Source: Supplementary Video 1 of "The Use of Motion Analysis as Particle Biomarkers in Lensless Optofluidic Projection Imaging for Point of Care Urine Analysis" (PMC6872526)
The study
The authors build a low-cost lensless imager in which fluid passes through a removable microfluidic channel (80 µm high, 1 mm wide) clamped onto a camera chip. A white LED casts the shadows of particles onto the chip. They test whether the way particles move can help to tell urine constituents apart.

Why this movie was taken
It is a test of the tracking software. It is a single grey-scale view of shadow images, without stain or fluorescence; the background has been removed computationally, and large distortions are artifacts of that step. Coloured boxes are drawn by the software and mark example objects; the colours do not report a marker or cell type. Particles can lie at different heights, about 20 to 100 µm from the chip. The sample is not stated for this movie (the paper uses diluted human blood, patient urine and cultured Trichomonas vaginalis). Recording was typically at 25 frames per second; no clock or scale bar is visible in the frames shown.

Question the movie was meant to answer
How well can software detect individual moving particles and follow them from frame to frame?

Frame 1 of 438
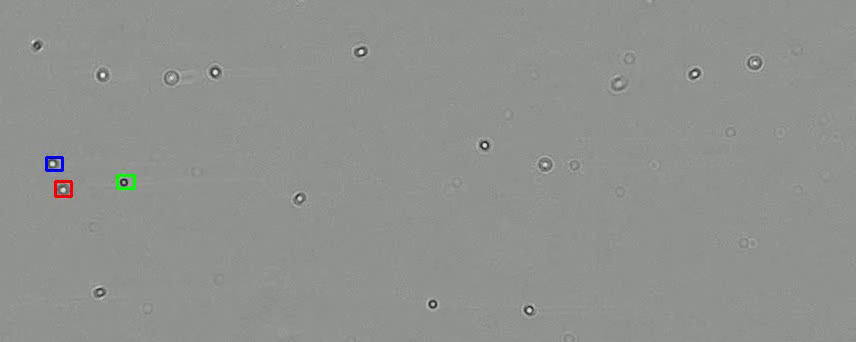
The system is a dilute suspension of microscopic particles, probably cells, carried by fluid through a shallow channel. The sample is not named, so they could be blood cells, urine constituents or Trichomonas. In a channel 80 µm high, flow is laminar: fluid moves fastest at mid-height and slows to zero at the floor and roof. A passive cell therefore travels at a speed set largely by its height, and cells denser than the medium sink into slower layers, where they may roll or stick. A swimming trichomonad would add flagellar propulsion and could leave its streamline. The experiment asks whether software can follow each particle well enough to read such behaviour.

At this moment the particles are sparse and mostly single, so neighbours should rarely disturb one another's paths. Some cast compact, dark-rimmed shadows with bright centres, while others cast broader or very faint rings. This spread probably reflects differences in height as well as in size and refractive index, so ring diameter cannot be read as cell size. A few shadows look slightly oval, perhaps from tilted or non-spherical cells. Faint streaks beside several particles run lengthwise, consistent with transport along the channel, though background subtraction could leave them and one frame cannot establish motion or direction.

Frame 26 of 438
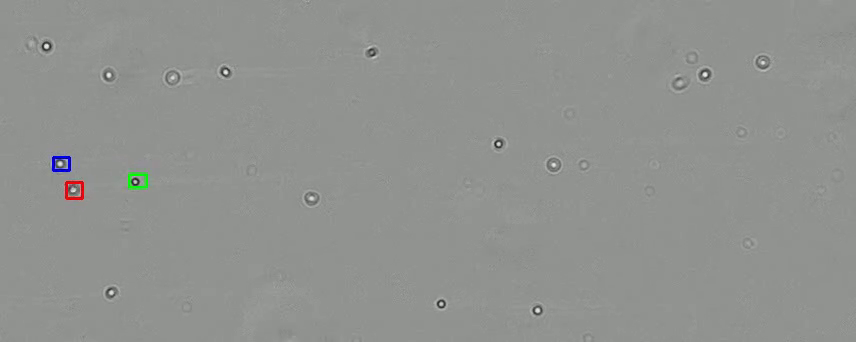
The flow carries the particles downstream in one direction and sorts them by speed. Most compact, dark-rimmed particles creep forward by about one ring diameter, while several faint rings travel roughly three to six times farther. This fits the expected laminar profile: sharp, slow shadows probably come from cells near the chip-side floor, and blurred, fast ones from cells nearer mid-height. Some faint rings barely advance, perhaps because those cells lie near the roof. One particle in the upper upstream group hardly moves while its neighbours pass on, suggesting adhesion or strong wall drag.

Several slow cells also change outline: one downstream turns from oval to narrow and split, then to a round, bright-centred ring. That is probably tumbling in the near-wall shear, as expected of non-spherical cells such as red-cell discs, though it does not identify them. Paths stay nearly straight, with no clear sign of swimming, and the three boxed particles remain tracked.

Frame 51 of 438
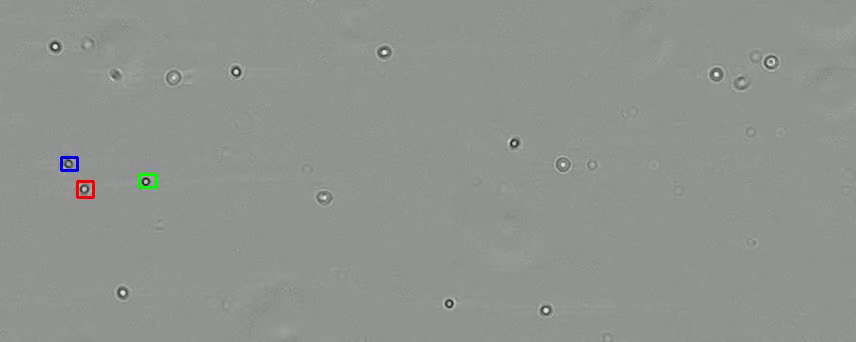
The laminar flow keeps carrying the cells downstream in layers, and two overtakings now test that picture. In the downstream upper group, a faint oval cell draws level with a slow, dark-rimmed one, their shadows overlap, and it emerges ahead. Neither visibly deflects or slows, so they probably passed at different heights rather than colliding. A second faint cell does the same at the upstream end. The faint cells cover about two to six times the distance of the slow ones, with no clear gap between the groups, as expected of a continuous velocity profile.

Near the wall, two cells turn at almost the same moment. The red-boxed cell loses its bright centre near frame 47, becomes a dark, off-centre crescent and is already recovering, while the upstream neighbour of the nearly stationary cell becomes an oblique, split shadow. Both keep advancing, so tumbling is the likely cause, and the software keeps hold of the boxed cell. The nearly stationary cell still barely moves and keeps its round outline, which strengthens the case for adhesion. None shows clear swimming.

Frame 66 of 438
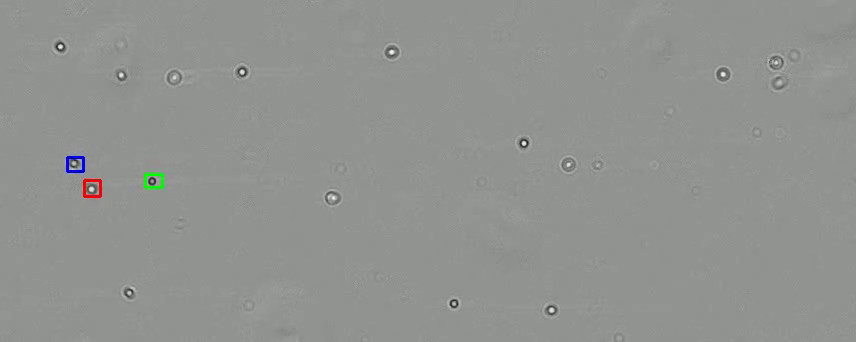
The near-wall cells keep rotating as the flow carries them. The cell just upstream of the nearly stationary one, last seen as an oblique split shadow, regains a compact shape with a bright centre while advancing less than its own width. The red-boxed cell also regains its bright centre, completing its flip, just as the blue-boxed cell loses its own and dims. A slow cell near the lower edge goes from round to oblique. These changes come without an obvious change in pace, so tumbling in the shear explains them better than a change of height, though small height shifts remain possible.

A third overtaking occurs in the downstream upper group: a faint cell crosses a slow, broad-ringed one and emerges ahead on an almost straight path, again suggesting separate heights. Fast cells cover up to about six times the slow cells' distance, and the nearly stationary one stays put, consistent with adhesion. A faint downstream ring also stays fixed, but its contrast is reversed, bright-rimmed rather than dark-rimmed, so it is probably a trace of the background subtraction and not a cell. The three boxed cells stay tracked; none visibly swims.

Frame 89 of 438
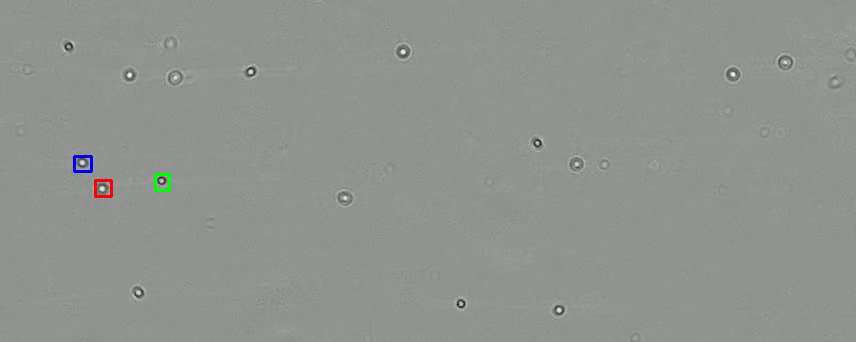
The flow continues to resolve the cells by speed, including small differences within the slow layer. The red-boxed cell advances about 1.4 times as far as its blue-boxed neighbour, so the gap between them widens, and slow cells elsewhere differ about twofold. Near a wall, velocity rises steeply with height, so a few micrometres of clearance, or cell size, could explain this. The faint cells cover about three to six and a half times the slow distance, spread across that range, as expected if they occupy many heights; the fastest are probably nearest mid-height.

Near-wall cells also continue to turn. The leading upper upstream-end cell dims over several frames, then regains a bright, oblique centre, while the mid-channel dark-rimmed cell changes from round to narrow and oblique, and the blue-boxed cell recovers its bright centre. All keep advancing, favouring tumbling. The cell thought to be adherent barely moves as its upstream neighbour closes in. The green box changes shape around an almost unchanged cell, so that is a detection effect.

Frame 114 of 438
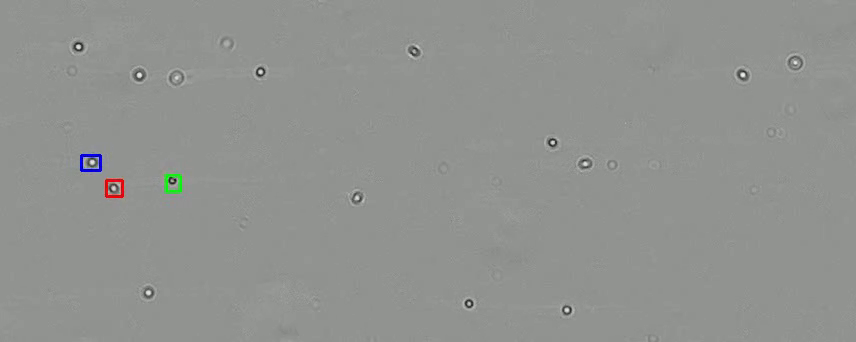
The near-wall cells tumble out of step with one another while the flow keeps moving them steadily. The dark-rimmed cell in the upper middle and the one in the lower middle stay nearly round for much of the interval, then become compact or oblique within several frames. The mid-channel leader becomes oval, while the narrow cell behind it rounds up. The green-boxed cell starts its first clear turn at the end: its dark rim begins to open into a C. Sheared discs are known to spend long periods near one orientation and then flip, so unequal starting angles could explain this, although the cells remain unidentified.

Several faint rings, including the one just ahead of the mid-channel leader, advance no farther than the sharp slow cells, while other faint ones go about three to six times farther. That supports two slow layers, with the faint laggards probably near the roof. The apparently adherent cell again barely moves, and its upstream neighbour has closed about a fifth of their gap; they may soon test whether they share a height. The boxed cells remain tracked, without visible swimming.

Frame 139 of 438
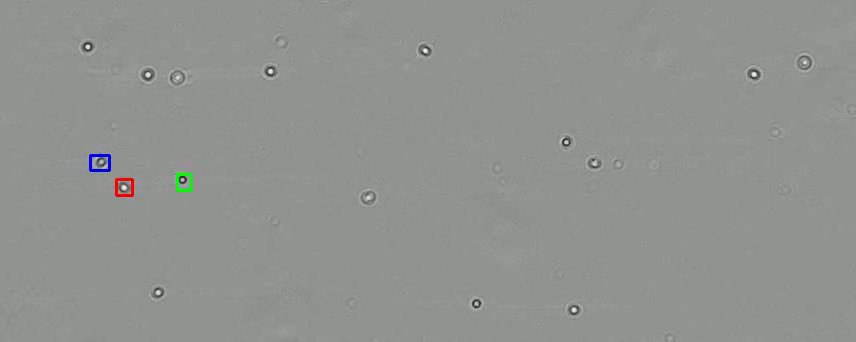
The shear turns two boxed near-wall cells, and the red one's flip briefly disrupts its detection. Near frame 120 its shadow dims and becomes an oblique, split shape, and the box shifts to its flank, leaving much of the cell outside. The box recentres within about five frames, and the bright centre is back within about ten. This is its second flip, some 70 frames after the first. The cell advances no faster than before, so the software probably caught only part of a cell presenting a different face. The green-boxed cell meanwhile stays open as a C until about frame 130, then closes into a full ring. Cells in the upper middle and the downstream upper group also narrow and then brighten, again while moving steadily.

The red-boxed cell still gains slightly on the blue one, but by less than before, so their speed difference is not a fixed property; orientation or small changes in wall clearance could alter it. The apparently adherent cell barely moves, and its upstream neighbour closes another fifth of the gap without visible contact. Downstream, a faint ring creeps on more slowly than the sharp cells, perhaps along the roof. The fastest cells still travel about six times farther, without evident swimming.

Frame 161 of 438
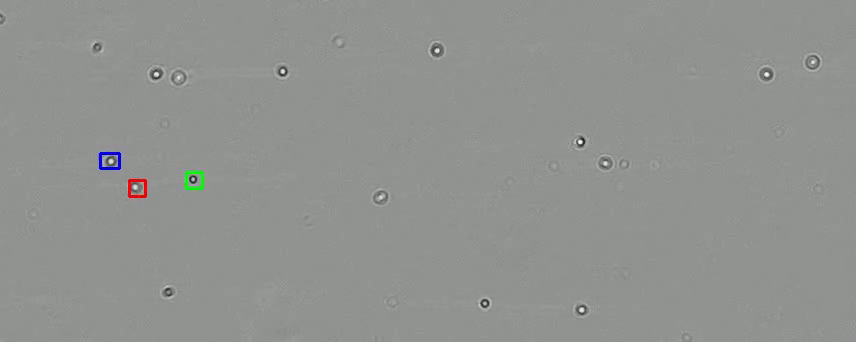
The flow speeds up near the end of this interval. From about frame 150 to 160 the slow cells' pace begins to rise, and a fast, faint cell quickens by about a third over the same frames. Because both layers respond, a higher flow rate is more likely than cells changing height, though the movie does not report its cause.

Near the wall, one cell flips quickly while others turn gradually. The mid-channel dark-rimmed cell is compact and round at first, narrows and dims over several frames, then opens into a broad ring and becomes compact and bright-centred again, all while advancing. The leading upper upstream-end cell instead loses its bright centre slowly and is still dim, and the blue-boxed cell dims near frame 145 and recovers. All fit tumbling in which a non-spherical cell lingers near one orientation and then turns, although focus drift could contribute to the slow dimming.

The red and blue cells now advance almost equally. The apparently adherent cell shifts less than a fifth as far as its upstream neighbour, which closes another quarter of their gap without yet touching. A faint downstream ring keeps creeping on slowly. Fast cells travel about three to six times farther than sharp ones, none evidently swims, and a new cell enters upstream.

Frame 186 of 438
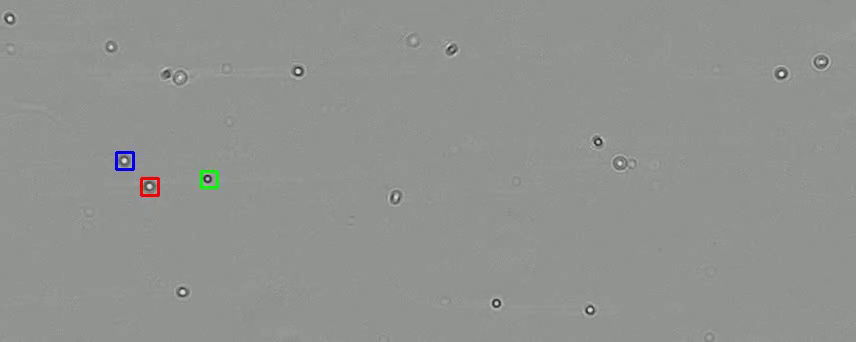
The faster flow settles in, and the cell closing on the apparently adherent one now reaches it, at least in projection. Most slow cells advance about 40% faster than before frame 150, and fast cells have quickened by about a third. A few, such as one near the lower edge, have not, perhaps because local wall drag holds them back; their lag also argues against a mere change in image timing. The adherent cell barely shifts while its neighbour advances about seven times as far, until their shadows touch. The approaching cell loses its bright centre and becomes small, dark and oblique, but does not slow. Contact could have turned it, yet isolated cells turn the same way: the upper-middle cell becomes oblique and split, while one near the lower upstream end becomes rounder and brighter. Ordinary tumbling therefore suffices, and whether the pair share a height remains open. A fast, faint cell emerges from beside the pair and continues nearly straight, probably well above them.

Downstream, the broad-ringed cell gains on a creeping faint ring until their shadows meet. The red and blue cells advance nearly equally, and all three boxed cells stay tracked.

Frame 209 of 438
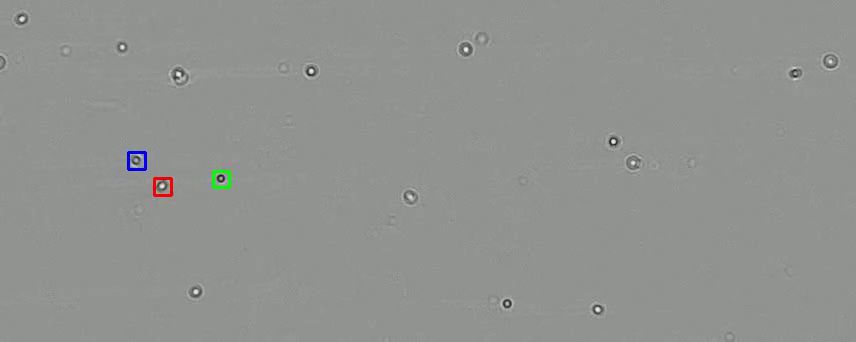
The near-wall cell that met the apparently adherent one now slides across its shadow without slowing, so the two probably sit at different heights. It advances about as far as isolated slow cells while the adherent one stays put, and their centres nearly coincide by the end, with no visible deflection. The adherent cell's broader, paler ring hints that it is farther from the chip, perhaps stuck to the roof. Downstream, the broad-ringed cell likewise moves over the slower faint ring beside it.

The approaching cell also regains its bright centre, so the earlier change fits tumbling rather than a lasting effect of contact. The red-boxed cell turns oblique near frame 200 and recovers within about ten frames. This is its third flip, after gaps of roughly 70 and 80 frames, as expected of repeated tumbling. The upper-middle cell rounds up as a faint cell overtakes it four to five times faster, while the dark-rimmed downstream upper cell loses its bright centre. The boxed cells advance almost equally and stay tracked, even as the blue one's centre dims.

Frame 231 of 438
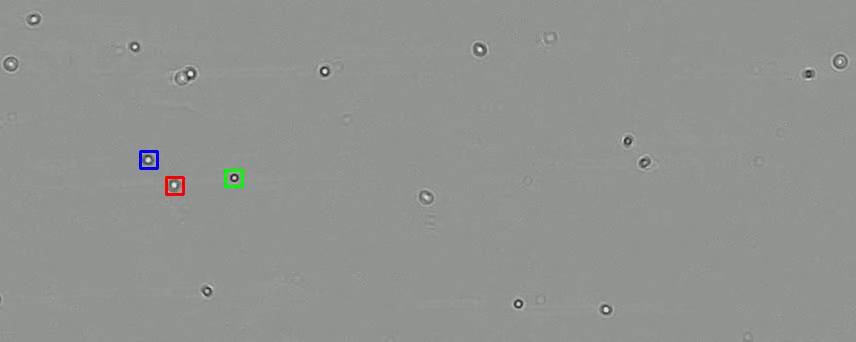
The near-wall cell completes its pass over the apparently adherent one and is carried on downstream. Its dark rim and bright centre emerge ahead, at nearly the pace of isolated slow cells, while the paler cell stays where it was. Neither sticks nor is dragged along, so firm contact is unlikely and separation in height more probable. In the upper middle, a much faster faint cell likewise overtakes a slow one, whose brief dimming ends as their shadows part.

The broad-ringed cell of the downstream middle pair now turns into a compact, dark, oblique shadow while still advancing steadily. Tumbling could do this by changing how the cell refracts light. This weakens my earlier use of the adherent cell's broad, pale ring to place it near the roof: orientation alone might give that look.

The blue-boxed cell gradually regains its bright centre, while a lower upstream cell becomes oblique. All three boxed cells advance nearly equally and remain tracked, with no evident swimming.

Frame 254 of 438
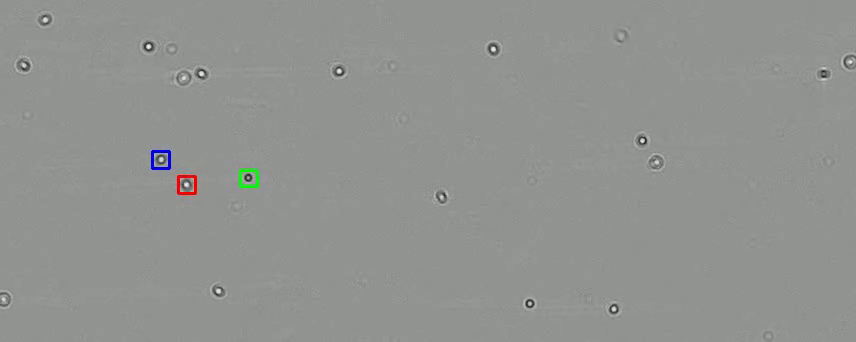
The shear reverses the change seen last time, which strengthens the tumbling explanation. The downstream middle cell that had become compact, dark and oblique opens back into a broad, pale ring while still advancing, and its partner turns from oblique to round. The mid-channel cell goes the other way, from a broad ring to a narrow, oblique shadow, without an obvious change of pace. Such reversible changes in separate cells suggest that each shows alternating faces, so ring breadth is a poor guide to height or cell type.

One cell does not alternate. The dark-rimmed downstream upper cell has kept the same barred, centre-dark face, aligned with the flow, for about 40 frames while advancing normally. A disc that rolls on its edge like a wheel would look like this; red cells in other shear-flow experiments tumble or roll depending on conditions [PMC8767062].

The apparently adherent cell keeps its broad ring and shifts only slightly, as expected if attachment prevents both tumbling and transport. The cell that crossed it is fully clear, moving slightly slower than many neighbours but not held back. At the upper upstream end, a faint cell overtakes a slow one about four times faster, without visible deflection. All three boxed cells remain tracked, with no evident swimming.

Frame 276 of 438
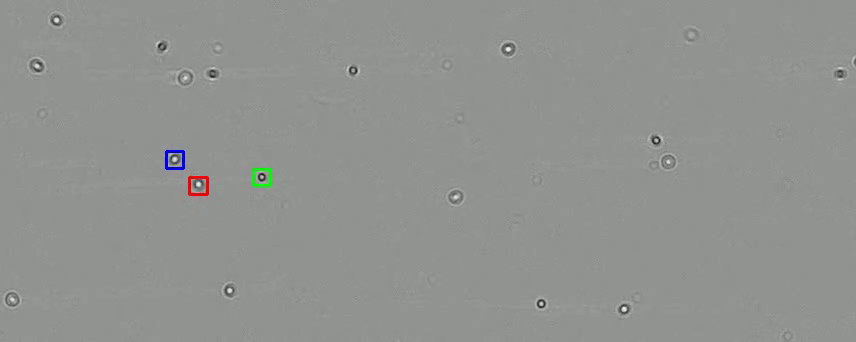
The shear flips the red-boxed cell a fourth time, and these flips now look roughly periodic, as expected of a non-spherical cell in steady shear. Near frame 262 its ring abruptly becomes a dark, off-centre feature at the box edge, then is round and bright-centred again within about ten frames. The gap since the last flip is just over 60 frames, shorter than the 70 to 80 before, which fits the faster flow. The box jumps off the cell's centre, as at its second flip, and recentres, so rotation briefly upsets detection but does not break the track. The blue-boxed cell dims only a few frames later.

The mid-channel cell also reopens quickly from narrow to a broad ring, then holds it, while the leading upper upstream-end cell and the upper-middle cell narrow more gradually. All keep advancing, which again favours tumbling. The barred downstream upper cell still keeps its face, as a rolling disc would.

The apparently adherent cell hardly shifts. Downstream, the creeping faint ring reappears behind the broad-ringed cell that passed over it, and its advance dies away by the end. Fast cells travel three to five times farther than most sharp ones, without evident swimming.

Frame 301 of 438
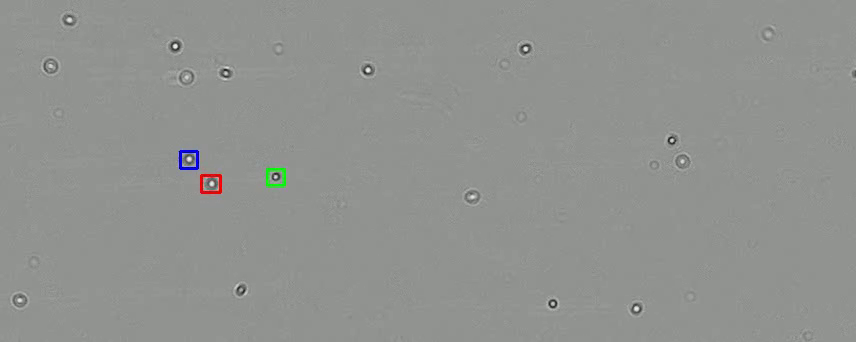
The flow keeps turning the near-wall cells, and the green-boxed cell turns again. Its dark rim fades over roughly ten frames, then returns within about four with an off-centre bright spot, while the cell advances as steadily as its boxed neighbours. That again favours tumbling, though this face differs from the open C it showed near frame 120, and the software holds it. The red-boxed cell keeps its round, bright face, as expected between flips. The leading upper upstream-end and upper-middle cells regain bright centres, whereas a lower cell narrows and tilts.

The faint ring behind the downstream pair no longer moves while both partners advance about a ring diameter. It had been creeping at about half the sharp cells' pace, so this cell has come to rest, probably by sticking to a wall, perhaps the roof. The original adherent cell also stays nearly in place.

Most fast, faint cells travel about four times farther than sharp ones, but one broad faint ring exceeds five, perhaps nearer mid-height. None evidently swims.

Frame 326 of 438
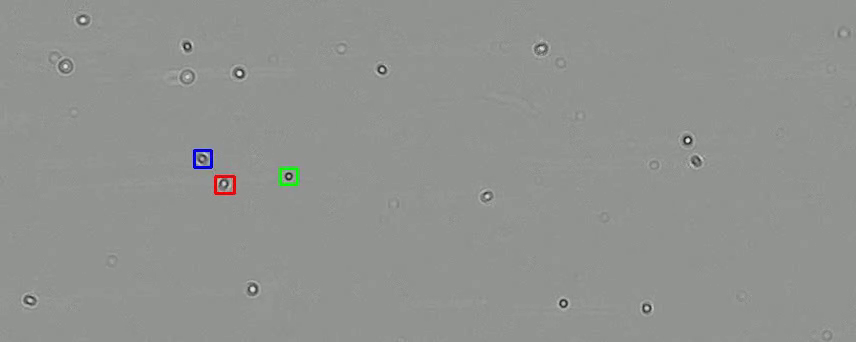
The near-wall shear turns two boxed cells almost together. The red-boxed cell stays round and bright-centred for most of the interval, then becomes oblique and split near frame 323 and is already recovering. This fifth flip follows the fourth by roughly 60 frames, strengthening the case for periodic tumbling. Its box again slips off the cell for a moment, then recentres. The blue-boxed cell loses its round, bright face within a few frames of it, as it did at the last flip. Since they do not touch, the two probably have similar periods in the same shear.

The broad-ringed cell of the downstream pair again becomes compact and oblique, about 95 frames after last doing so, which hints at a slower cycle. The downstream upper cell splits and then opens into a broad ring while a faint cell passes about four times faster. Isolated cells turn similarly, so the passage need not be the cause.

The faint ring behind the pair has not moved, supporting adhesion, and the original adherent cell nearly keeps its place and face.

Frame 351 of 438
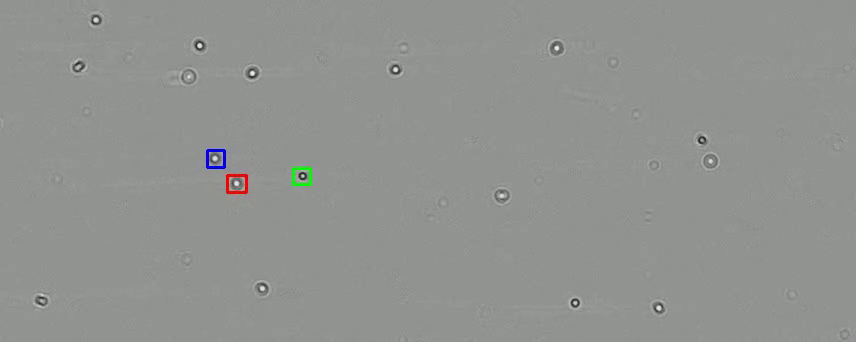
The near-wall cells finish one set of turns and begin another, as expected if shear drives repeated tumbling. The red-boxed cell is bright-centred again within about eight frames, and the blue one recovers slightly later and more gradually. The compact, oblique cell of the downstream pair opens into a broad ring at about the same time and holds it. This repeats its earlier sequence and supports a slower cycle. Its round partner turns oblique only near the end.

In the upper upstream group, a faint cell overtakes a slow one at more than five times its speed. The slow cell stays round during the crossing and splits only some ten frames later, so contact is an unlikely trigger.

The cells nearest the lower edge advance about a fifth less than most other sharp cells, perhaps through extra side-wall drag or less floor clearance. The two apparently adherent cells stay put, and none evidently swims.

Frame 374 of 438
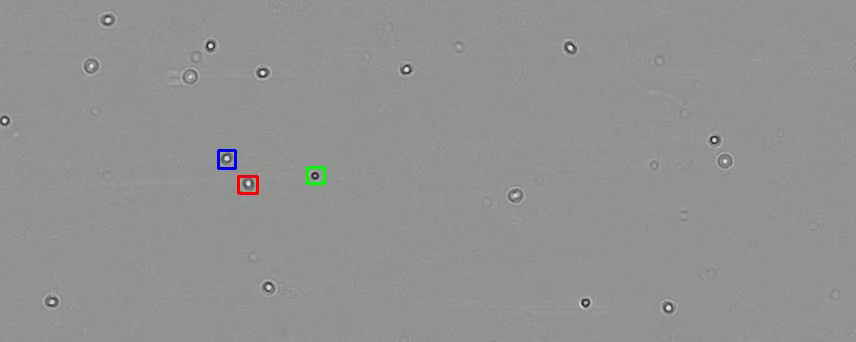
The near-wall cells keep tumbling out of phase. In the upper upstream group, the oblique, split cell opens over roughly ten frames into a broad, round ring while the cell ahead broadens and pales. The downstream upper cell instead narrows to a tilted oval. All keep advancing, so shear-driven turning remains the best explanation. The red-boxed cell keeps a bright centre that has moved off-axis, perhaps the start of its next flip, which its earlier rhythm predicts soon.

One lower upstream cell advances only about 60% as far as cells nearer the lower edge. Extra side-wall drag, which I suggested earlier, therefore cannot explain its slowness; smaller floor clearance or intermittent contact is more likely.

Faint cells travel four to six times farther than sharp ones. A faint, curved thread covers about seven times, perhaps a fibre or mucus strand near mid-height, though subtraction may distort its outline. Both apparently adherent cells stay put, one new cell enters upstream, and the boxed cells remain tracked.

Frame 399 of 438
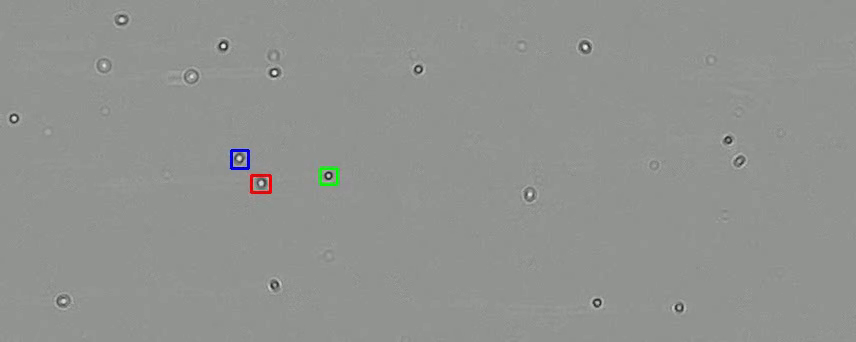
The shear flips the red-boxed cell a sixth time, as its earlier rhythm predicted. Near frame 385 its off-centre bright spot gives way to a dark, oblique face and its box slips aside once more, then a bright centre returns within about five frames. This comes about 60 frames after the fifth flip, good evidence for periodic tumbling. The blue-boxed cell turns a few frames later, for the third time in succession, again recovering more slowly, so the two probably have similar periods.

The broad-ringed cell of the downstream pair turns compact and oblique about 75 frames after last doing so, not 95, so its slower cycle is less regular than I suggested. Its pace has risen by about a tenth, so a change in local shear or wall clearance may contribute.

In the upper upstream group, a faint cell passes a slow one about six times faster. The slow cell dims and splits, then recovers without changing pace; overlapping shadows may contribute, but the downstream upper cell turns similarly while isolated. The lower upstream cell still advances only about half as far as most others, the arrested faint ring stays put, and the original adherent cell barely creeps.

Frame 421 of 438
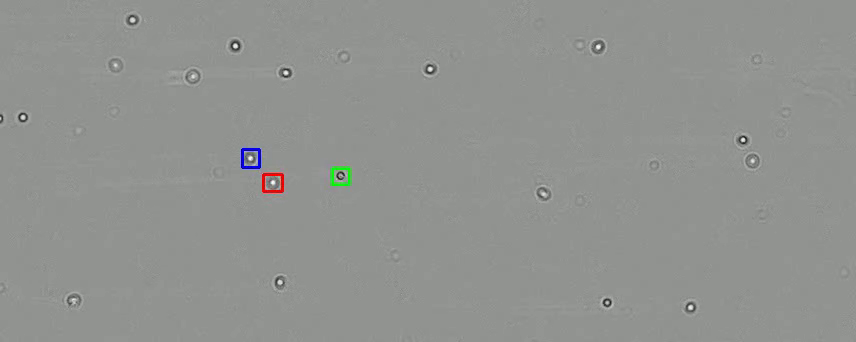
The near-wall shear now turns the green-boxed cell, while the red and blue cells rest between flips. Its closed dark rim opens into a C shape within about four frames and has only partly closed again. It showed the same open face near frame 120 and a faded one near 290, and its centre also dimmed slightly near 336 and 381. Green may therefore turn about every 40 frames, no slower than the red cell, with only some turns bringing a striking face toward the chip. The red and blue cells keep bright centres, as their rhythm predicts, and all three advance almost equally and stay tracked.

The broad-ringed cell of the downstream pair reopens from its oblique face, and the mid-channel cell narrows obliquely and then begins to open, both without slowing.

The lower upstream cell still covers only about half its neighbours' distance and drifts slightly sideways as it turns upright. Intermittent floor contact could do both; so small a drift is weak evidence for swimming. The arrested faint ring holds position and the original adherent cell barely creeps, fast cells travel about three to five times farther than most sharp ones, and a new cell enters upstream.

